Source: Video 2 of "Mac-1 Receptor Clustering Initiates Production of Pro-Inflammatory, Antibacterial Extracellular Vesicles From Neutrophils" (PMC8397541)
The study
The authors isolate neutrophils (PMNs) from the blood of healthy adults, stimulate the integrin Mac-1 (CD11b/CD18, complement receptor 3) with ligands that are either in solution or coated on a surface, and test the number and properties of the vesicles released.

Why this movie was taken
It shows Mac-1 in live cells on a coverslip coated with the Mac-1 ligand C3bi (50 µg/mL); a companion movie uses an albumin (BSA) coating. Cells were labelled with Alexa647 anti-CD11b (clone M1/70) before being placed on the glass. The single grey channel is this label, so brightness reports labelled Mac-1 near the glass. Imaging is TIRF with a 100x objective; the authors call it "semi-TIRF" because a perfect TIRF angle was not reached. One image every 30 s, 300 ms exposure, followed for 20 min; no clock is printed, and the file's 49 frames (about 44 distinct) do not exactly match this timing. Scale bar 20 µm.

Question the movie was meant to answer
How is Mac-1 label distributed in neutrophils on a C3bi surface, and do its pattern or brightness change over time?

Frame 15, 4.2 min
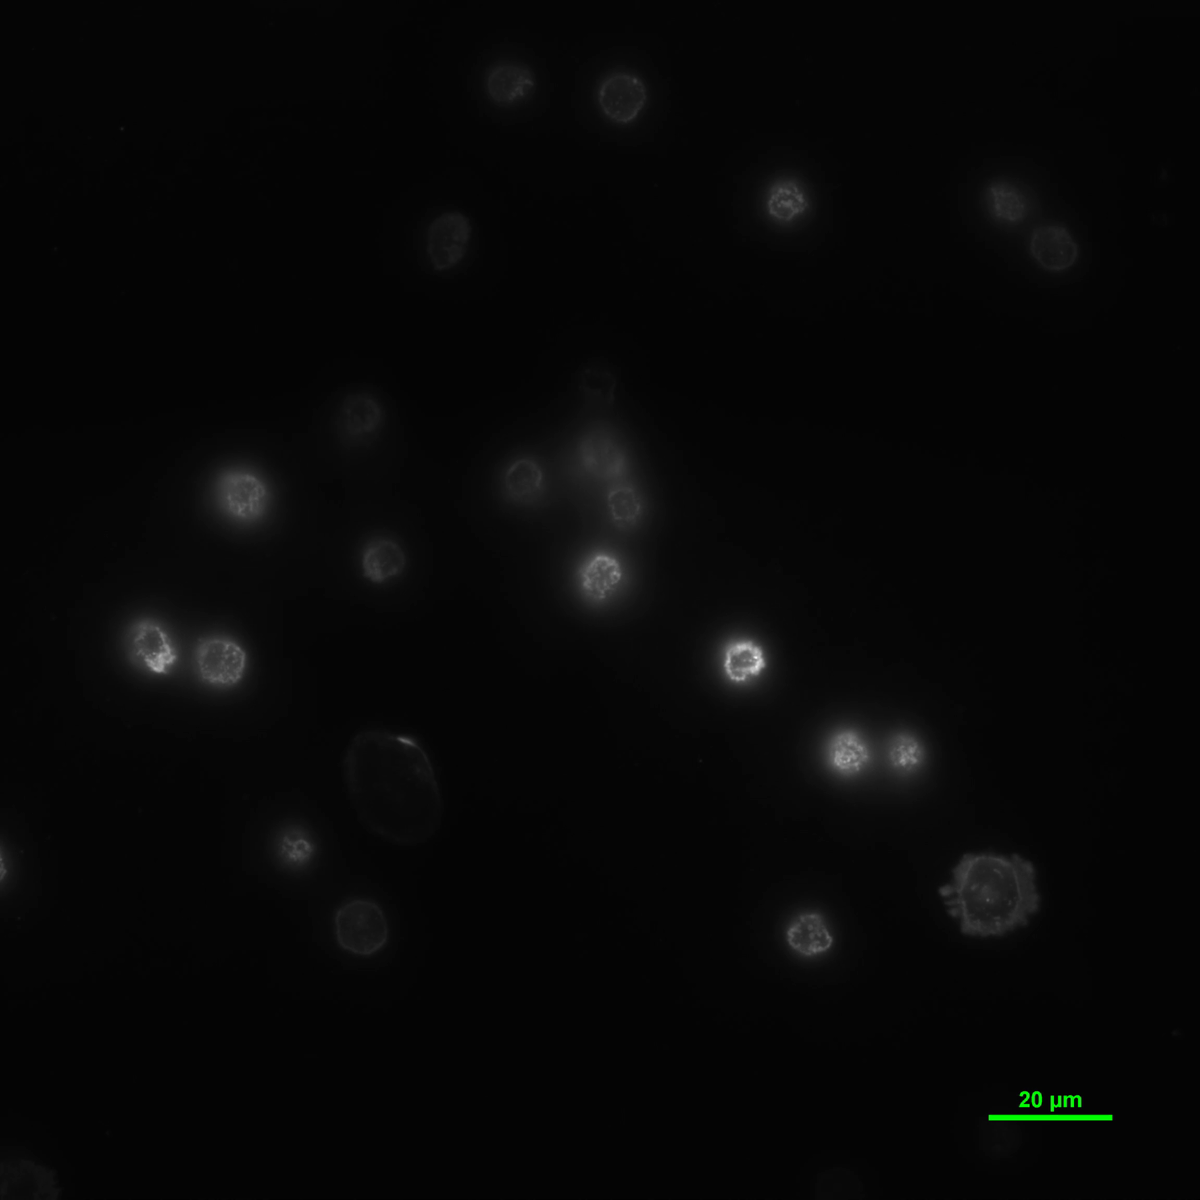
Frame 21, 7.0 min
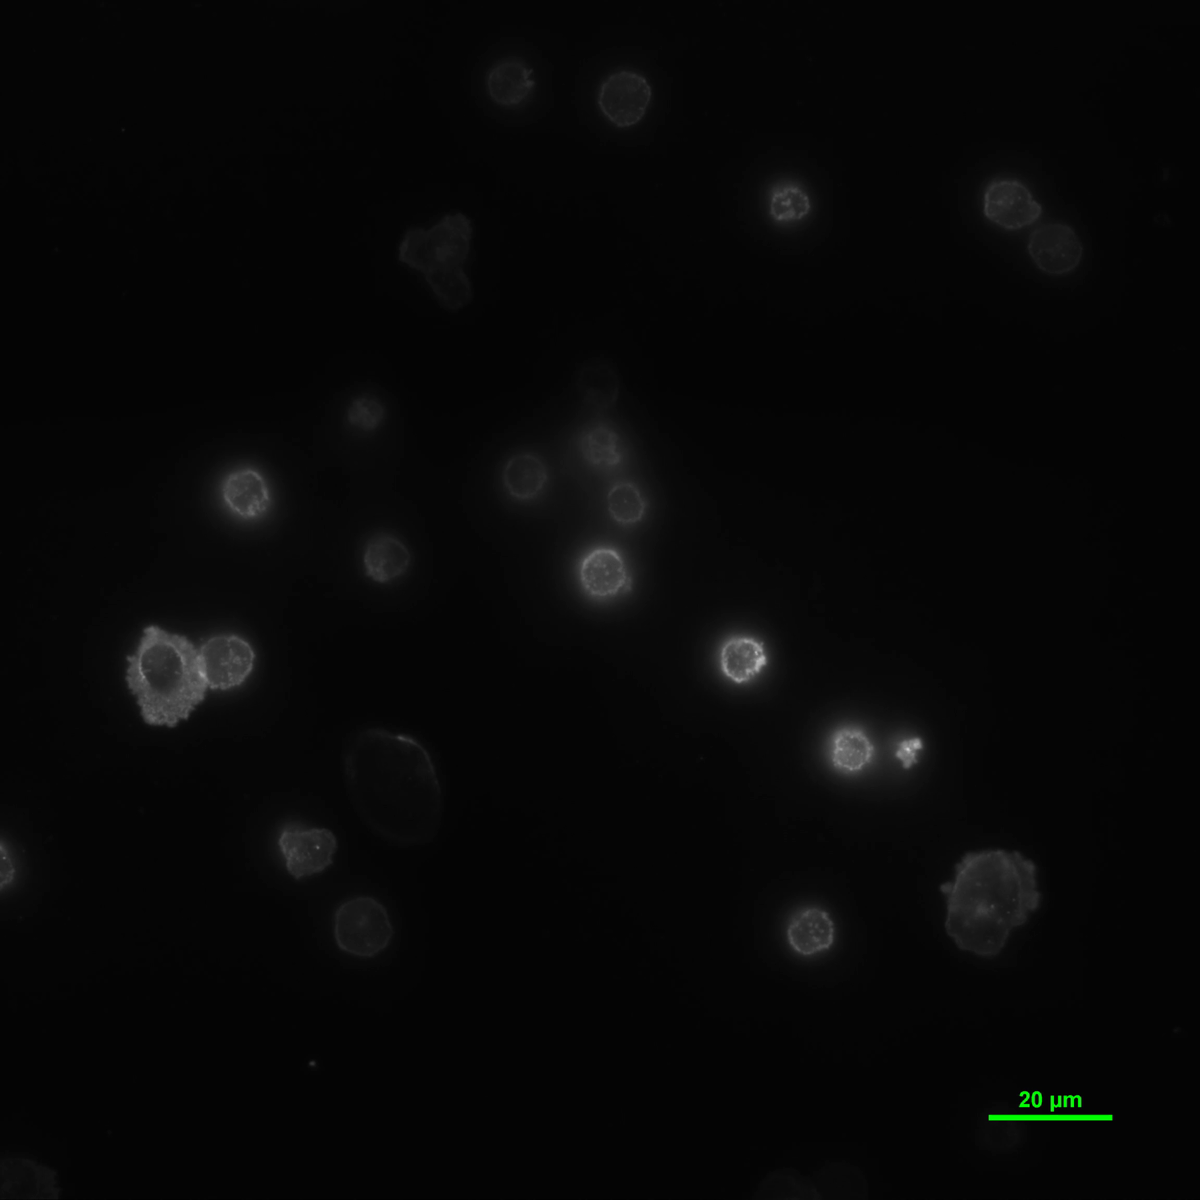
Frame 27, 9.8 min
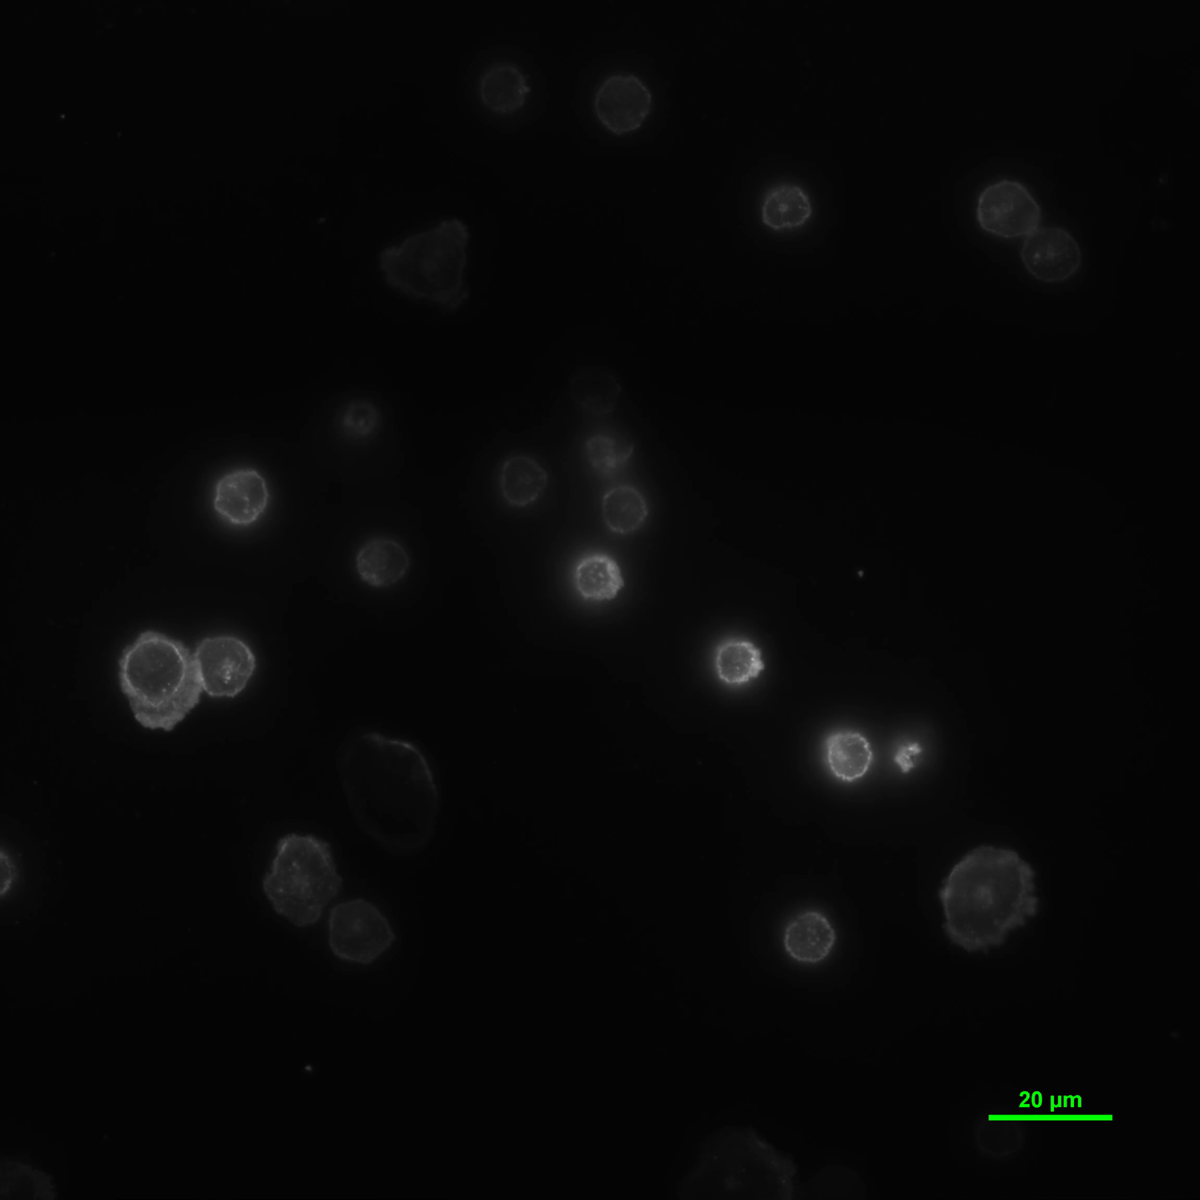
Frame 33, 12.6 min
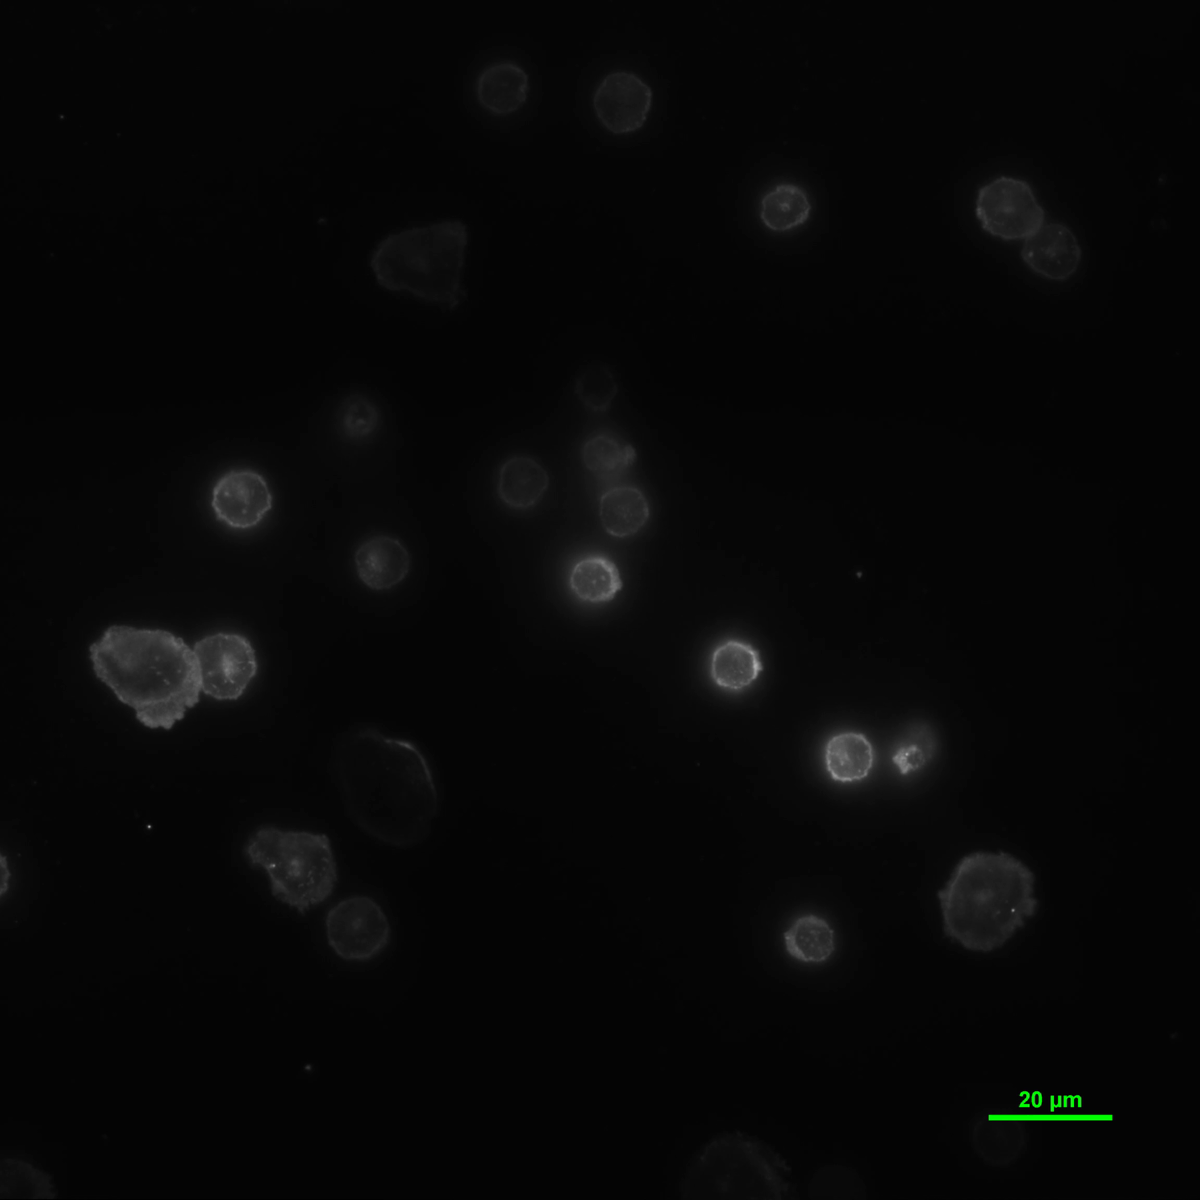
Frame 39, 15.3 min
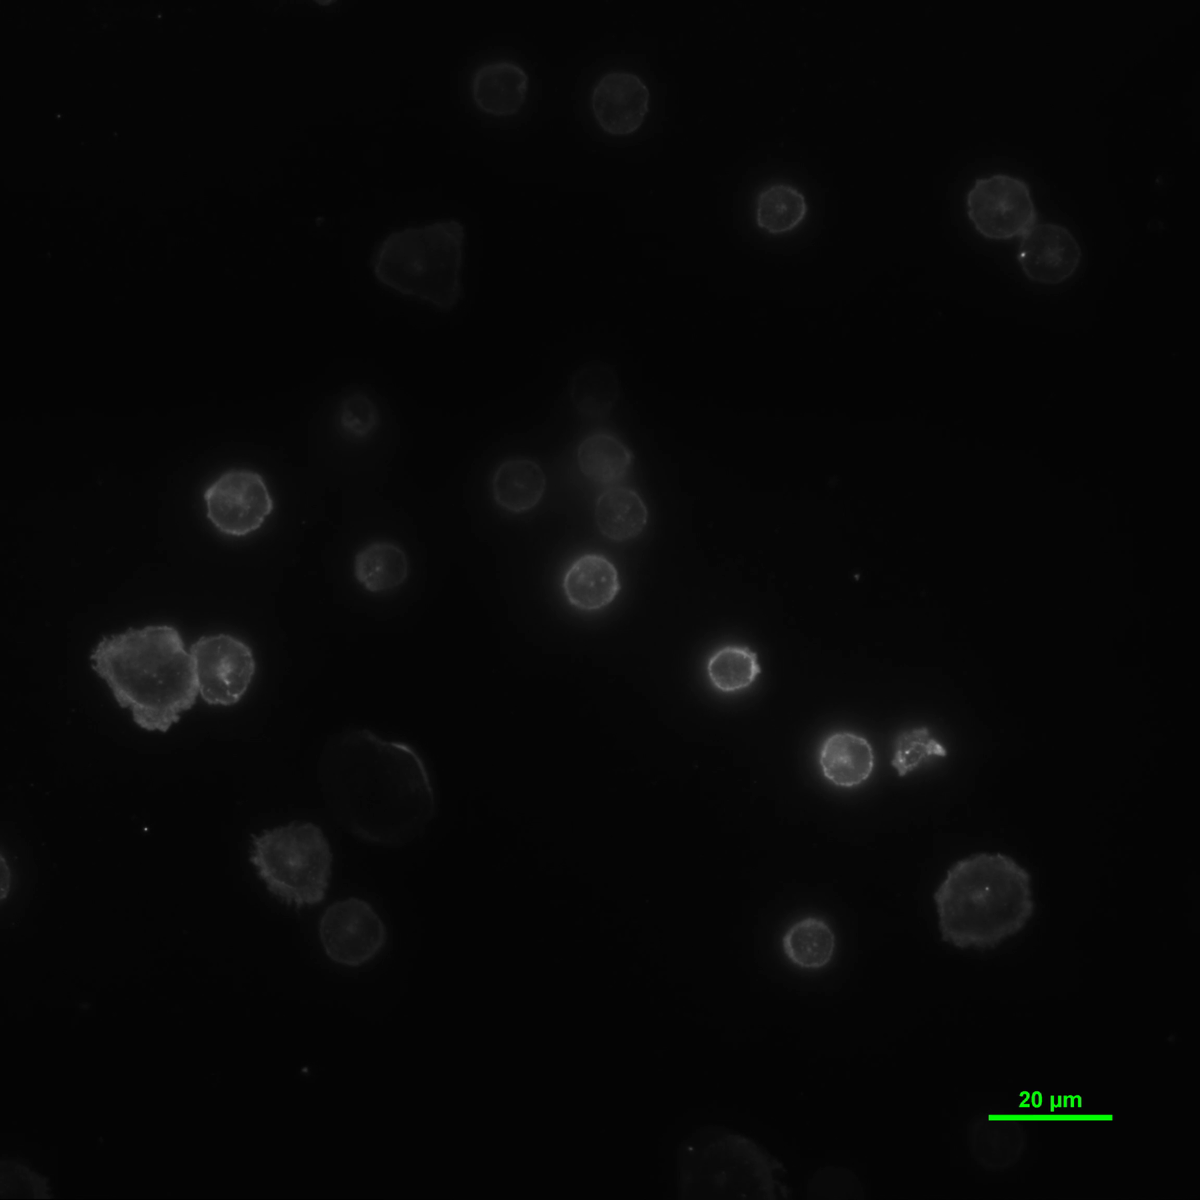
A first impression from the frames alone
A tiny Mac-1-dense foothold persists for about 8 min before the cell re-engages and then spreads abruptly. Seen: a dotted contact at 4.2 min shrinks to a compact bright cluster by 5.1 min and stays small until about 12.6 min, with a faint intermittent glow beside it. Folds then appear next to it (13.0-14.4 min). A narrow corner becomes a lobe (17.7-18.1 min), and the contact reaches about 18 µm with a cell-body band by 20.0 min. The old foothold stays joined to the new contact throughout. Inference: one cell hung from a strong, small adhesion, with most of its body above the light, and later re-engaged. The long arrest followed by spreading in about 2 min suggests that attachment and the decision to spread are separable. The foothold may be a stable Mac-1-C3bi cluster, a retained membrane patch, or a fragment on which a second cell landed. The ridges thin late in this cell too, so the ridge-to-sheet change follows the cell's own spreading rather than time since the movie began.

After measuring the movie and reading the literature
Neutrophil stalls on small foothold, then spreads
One of about 21 neutrophil contacts followed on a complement-coated surface stayed for about eight minutes as a small, bright Mac-1-labelled patch, formed an intermediate second contact, and then spread suddenly about 14 minutes after landing while the patch stayed in place.

Neutrophils dropped onto complement-coated glass touch down, then stay rounded or flatten. The finding concerns one of 21 tracked contacts. What cannot be tested comes first: without depth imaging or a cell dye, neither an attached body during the stall nor a single cell in the final contact is proved.

The sequence of shapes is real. The cell lands at frame 15 as a dotted disc, which contracts into a compact folded patch. Its half-maximum area falls from about 27 to 15-19 µm² and stays there until about frame 33, roughly eight minutes. It is small rather than tiny. Folds come into focus beside it (frames 34-36), partly withdraw and leave a bright corner, so the stall has an intermediate step. From the corner a smooth lobe erupts; area rises from 52 to 116 µm² at frames 44-47, some 14 min after landing.

How unusual is it? It has the smallest contact of 21 and the latest burst. Five of 21 burst at all; 16 did not, so not spreading is ordinary. The patch keeps its pattern best of eight contacts at six of seven times; one control equals it near the end.

Was one cell attached throughout? I think so, at about 75%. Total light held while the patch contracted, the new folds brought little extra light, and the final outline and area suit one cell. A glow kept changing side. Against this, haze preceded the folds as in a landing, dim cells land with little light, and two halo tests did not discriminate from controls. A second cell on a retained fragment remains possible at about 15%.

Cause is untested. The label cannot separate dense receptor from folded membrane, and nothing shows load, strong adhesion or C3bi binding. On albumin no similar case was seen, a weak negative because few cells spread there.

The paper measures label intensity. Its Supplementary Figure 2B,C prints this cell at about frame 47 as the example of cluster outlining, without its history.

The general idea is known. Nearest is work showing that most neutrophils adhere to C3b glass but only a fraction start spreading; T cells wait and then spread abruptly; a calcium rise is held to trigger neutrophil spreading. What remains new is an enduring foothold before a late burst, in one cell.

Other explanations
1. Retained fragment or patch, with a second cell landing about f33-35: about 15%. For: haze at f33 before folds at f34; dim cells land with small steps. Against: small light step, glow already present at f24-31, one outline and one-cell area at the end, new lobe as bright as the foothold.
2. A damaged or abnormal blebbing cell: about 8%. For: smooth rounded lobe at f46, lobes on BSA too. Against: ruffled edge and continued shape change at f48-49. Blebbing may also be how a tethered cell spreads. No viability marker, so untested.
3. Focus or display artefact: under 1%; neighbours remain sharp and steady.
4. The first reader's added claim that ridges thin with the cell's own spreading: seen by eye at f46-49 and in one other cell, not measured; no conclusion.

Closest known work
Nearest: PMC9822988 (opened). Human neutrophils on C3b glass, interference reflection, 30 min: most adhere, only a fraction spread, sigmoidal area curves, lower likelihood of initiating spreading on C3b. Same: adhesion and onset of spreading are separable. Differs: C3b and CR1, no Mac-1 label. Left as new: only the enduring folded Mac-1-labelled foothold with a late one-sided burst, in 1 cell.
PMC4657482 (opened): Jurkat cells, about 2-min lag, then all-or-none rapid spreading, a minority delayed. Differs: cell, ligand, shorter lag, transient contacts.
PMC6471475 (opened): Ca2+ rise precedes and causes neutrophil spreading; slowed spreading shows bleb-like unfolding. A possible mechanism, untested here.
PMC5575107 (opened): micro-ridges supply membrane; spreading under about 100 s.
PMC9455874 (opened): protrusion-driven, sigmoidal spreading on IgG.
PMC9497066 (abstract only): focal beta2-integrin cluster under tension triggers Ca2+ flux.

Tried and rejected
- Foothold correlation without controls (0.82-0.95), replaced by a high-passed version with seven other cells. An earlier draft called it better than all seven throughout; it is highest at 6 of 7 times.
- Leftmost-edge measure: clipped by the neighbour, discarded.
- Halo anticorrelation as rocking: a control was stronger, rejected.
- Halo-to-core ratio as proof of a body: within controls.
- Landing step as proof against a second cell: not decisive, dim cells exist.
- First duplicate-frame test on Video_1: threshold too high; redone, 39 states.
- Not possible here: depth imaging, cell identity, flow, Mac-1 blocking.

